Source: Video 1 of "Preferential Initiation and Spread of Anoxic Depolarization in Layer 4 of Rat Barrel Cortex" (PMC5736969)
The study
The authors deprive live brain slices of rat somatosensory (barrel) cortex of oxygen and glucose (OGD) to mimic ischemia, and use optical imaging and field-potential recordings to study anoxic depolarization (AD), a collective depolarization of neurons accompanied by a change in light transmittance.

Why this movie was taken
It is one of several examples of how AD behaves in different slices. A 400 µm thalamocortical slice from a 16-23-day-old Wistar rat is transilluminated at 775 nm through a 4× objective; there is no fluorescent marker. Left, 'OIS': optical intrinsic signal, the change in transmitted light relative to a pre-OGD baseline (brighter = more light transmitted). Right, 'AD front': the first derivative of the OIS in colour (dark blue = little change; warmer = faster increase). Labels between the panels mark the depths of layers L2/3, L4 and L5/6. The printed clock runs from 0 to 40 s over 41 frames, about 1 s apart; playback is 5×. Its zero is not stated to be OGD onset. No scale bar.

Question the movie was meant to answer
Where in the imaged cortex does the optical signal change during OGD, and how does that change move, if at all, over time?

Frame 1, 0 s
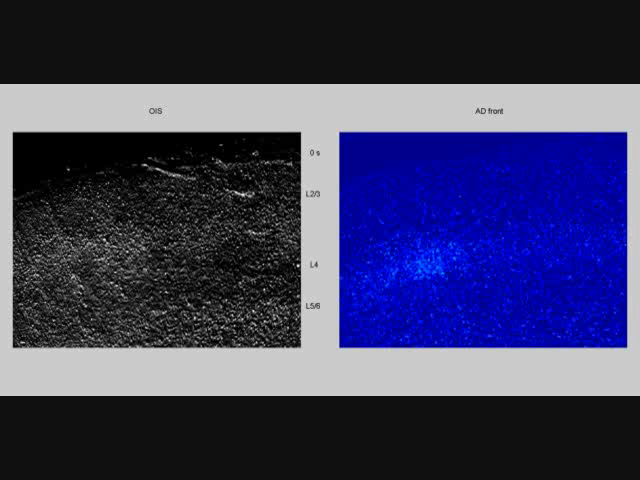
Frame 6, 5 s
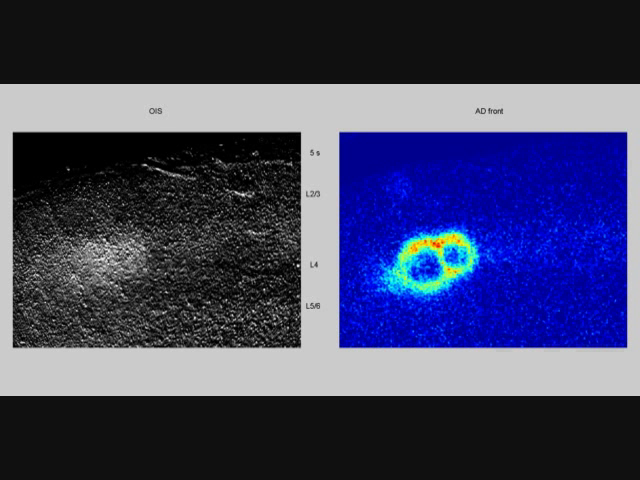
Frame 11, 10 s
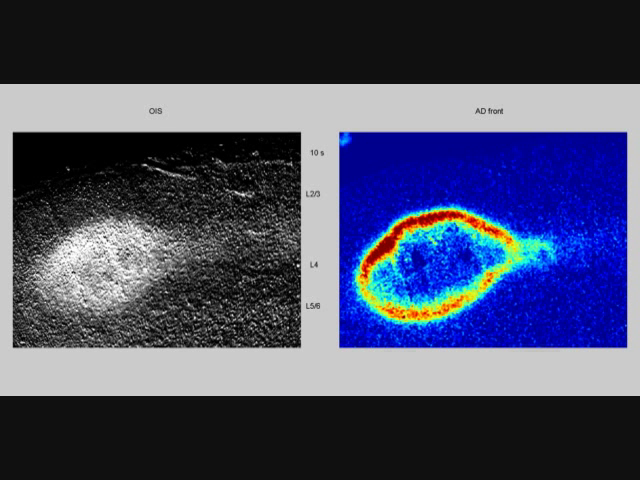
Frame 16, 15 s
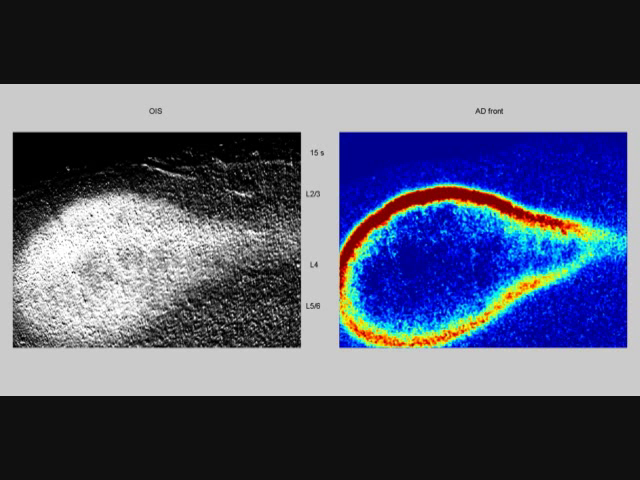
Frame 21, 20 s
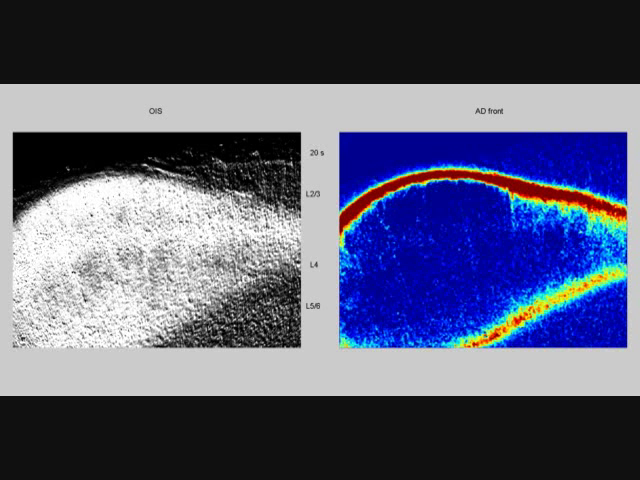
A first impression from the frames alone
A separate L4 patch rises ahead of the front, then merges with its tongue. A weak patch of rising transmittance is visible in frame 9, beyond a gap of lower rate, and is joined to the tip by frames 10-12. It lies near another of the later dim L4 patches. Recruitment here looks stepwise, perhaps barrel to barrel, rather than a smooth K+ diffusion front. Possible drives are synaptic or axonal coupling between barrels, or a patch that was about to fail on its own. The cause is not resolved.

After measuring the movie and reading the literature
A layer 4 patch rises before the wave
In one oxygen- and glucose-starved rat cortex slice, and less firmly in two others, a small spot in the barrel layer begins to turn more transparent a second or two before the main depolarization wave reaches it and is then absorbed.

When a brain slice loses oxygen and glucose, neurons depolarize together and the tissue turns transparent as a wave. Do some spots begin to fail before the wave arrives?

No test of cause is possible here: the movies have no potassium or voltage recording in the patch, no drug, and no radial cut between tip and patch. What follows is about what is seen.

In this slice one patch, 0.1-0.2 mm wide, rises faster than the tissue between it and the tip in frames 8 and 9: 39 against 27.5, then 47 against 32.5 on the decoded scale. It exceeds everything in quiet tissue, and the raw transmittance panel agrees. By frame 10 the gap has nearly caught up; in frame 11 the front overtakes both.

Several measurements weaken the stronger reading. The gap is rising too. All of L4 ahead of the tip creeps upward, while layers above and below hardly change, so the patch is a hump on a gradient. It never forms its own ring. Only one step is clear in the kymograph; the rest is close to continuous. It lies on part of a dim L4 zone but is not matched to a barrel.

Of five other movies opened, two show something similar, giving three of four uncut slices. In Video 4 a patch forms a loop joined to the front, though its raw excess is only 6-11%. In Video 3 the raw excess is nearly nil, though a loop appears later. Neither was tested against noise. Video 2 shows none, on a line that misses its ring's centre. The two cut slices were viewed only.

Uneven vulnerability is the simplest account: parts of L4 are nearer their limit and the front absorbs them. The authors' multiple-barrel initiation and barrel-matched metabolic staining fit it. A front that primes uneven tissue with potassium or glutamate fits nearly as well, and all the patches lie close to a front. The first reader's contrast between stepwise recruitment and potassium diffusion is therefore too sharp. Synaptic coupling is untested and less likely, since evoked responses fail during OGD.

The right L4 tip moves at about 6.8 mm/min, twice the leftward speed; the paper's mean is 1.7. I cannot explain this disagreement.

The paper plots the patch in Fig. 3A at 5'07'' and the Video 4 loop in Fig. 3D, without comment. Searches found no paper describing it. It is a small refinement of the published L4 preference, firm in one slice.

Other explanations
1. Front-driven priming (K+ or glutamate) acting on uneven tissue, about 33%. For: patches appear 1-4 s before arrival and near the tip in all 3 slices that show one; no patch was seen far from a front in these three. Against as sole cause: a smooth diffusing signal in uniform tissue should not give a farther point a higher rate than a nearer one; with uneven sensitivity it can. Not separable here from the best explanation.
2. Barrel-to-barrel synaptic or axonal recruitment, about 5%. For: restricted to L4. Against: untested here; the authors report that evoked L4 responses decline during OGD and are abolished during and after AD.
3. Optical gain, or a front slanted in depth within the 400 µm slice, about 6%. For: peak front rate varies along L4 (78-136). Against gain: final OIS is similar at gap and patch (156 and 162; slightly clipped), less than the 1.27x difference, and the patch's later peak rate is lower, not higher. Depth cannot be tested.
4. Noise, debris, drift or codec, below 1% for the main movie: both panels, several frames, above quiet-tissue maximum, no shift. A one-frame speck at the upper left of frame 11 looks different.

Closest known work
Nearest, opened: PMC5736969 (source). Same slice, multiple-barrel initiation and L4 preference. What is left as new: the statement and measurement that a nearby L4 patch rises before the tip and merges with its tongue, firm in 1 slice and suggestive in 2.
PMC8094470 (passages opened): OGD in rat slices gives foci in parietal and temporal cortex; no barrel-scale pre-front patch in the passages read.
PMC6305551, PMC10034194, PMC7643106 (passages opened): same group and preparation; swelling, immature neurons, cell survival; no pre-front patch in the passages read.
PMC7393358, PMC13607438 (search listings only, not opened): heterogeneous CSD propagation in vivo; multifocal SD after seizures in vivo.

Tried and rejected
Noise and colour-map artefact: rejected for the main movie (raw OIS panel, quiet-tissue maximum); not tested in Videos 3 and 4. Drift: zero shift. Saturation: 0-1% in these regions at frame 12. Regular barrel-by-barrel staircase: not supported, since only the x 182-206 step is clear. Match of the patch to a barrel centre: not established. The stated refutation (continuous gradient with no gap) is not met, although the gap is shallow and itself rising.

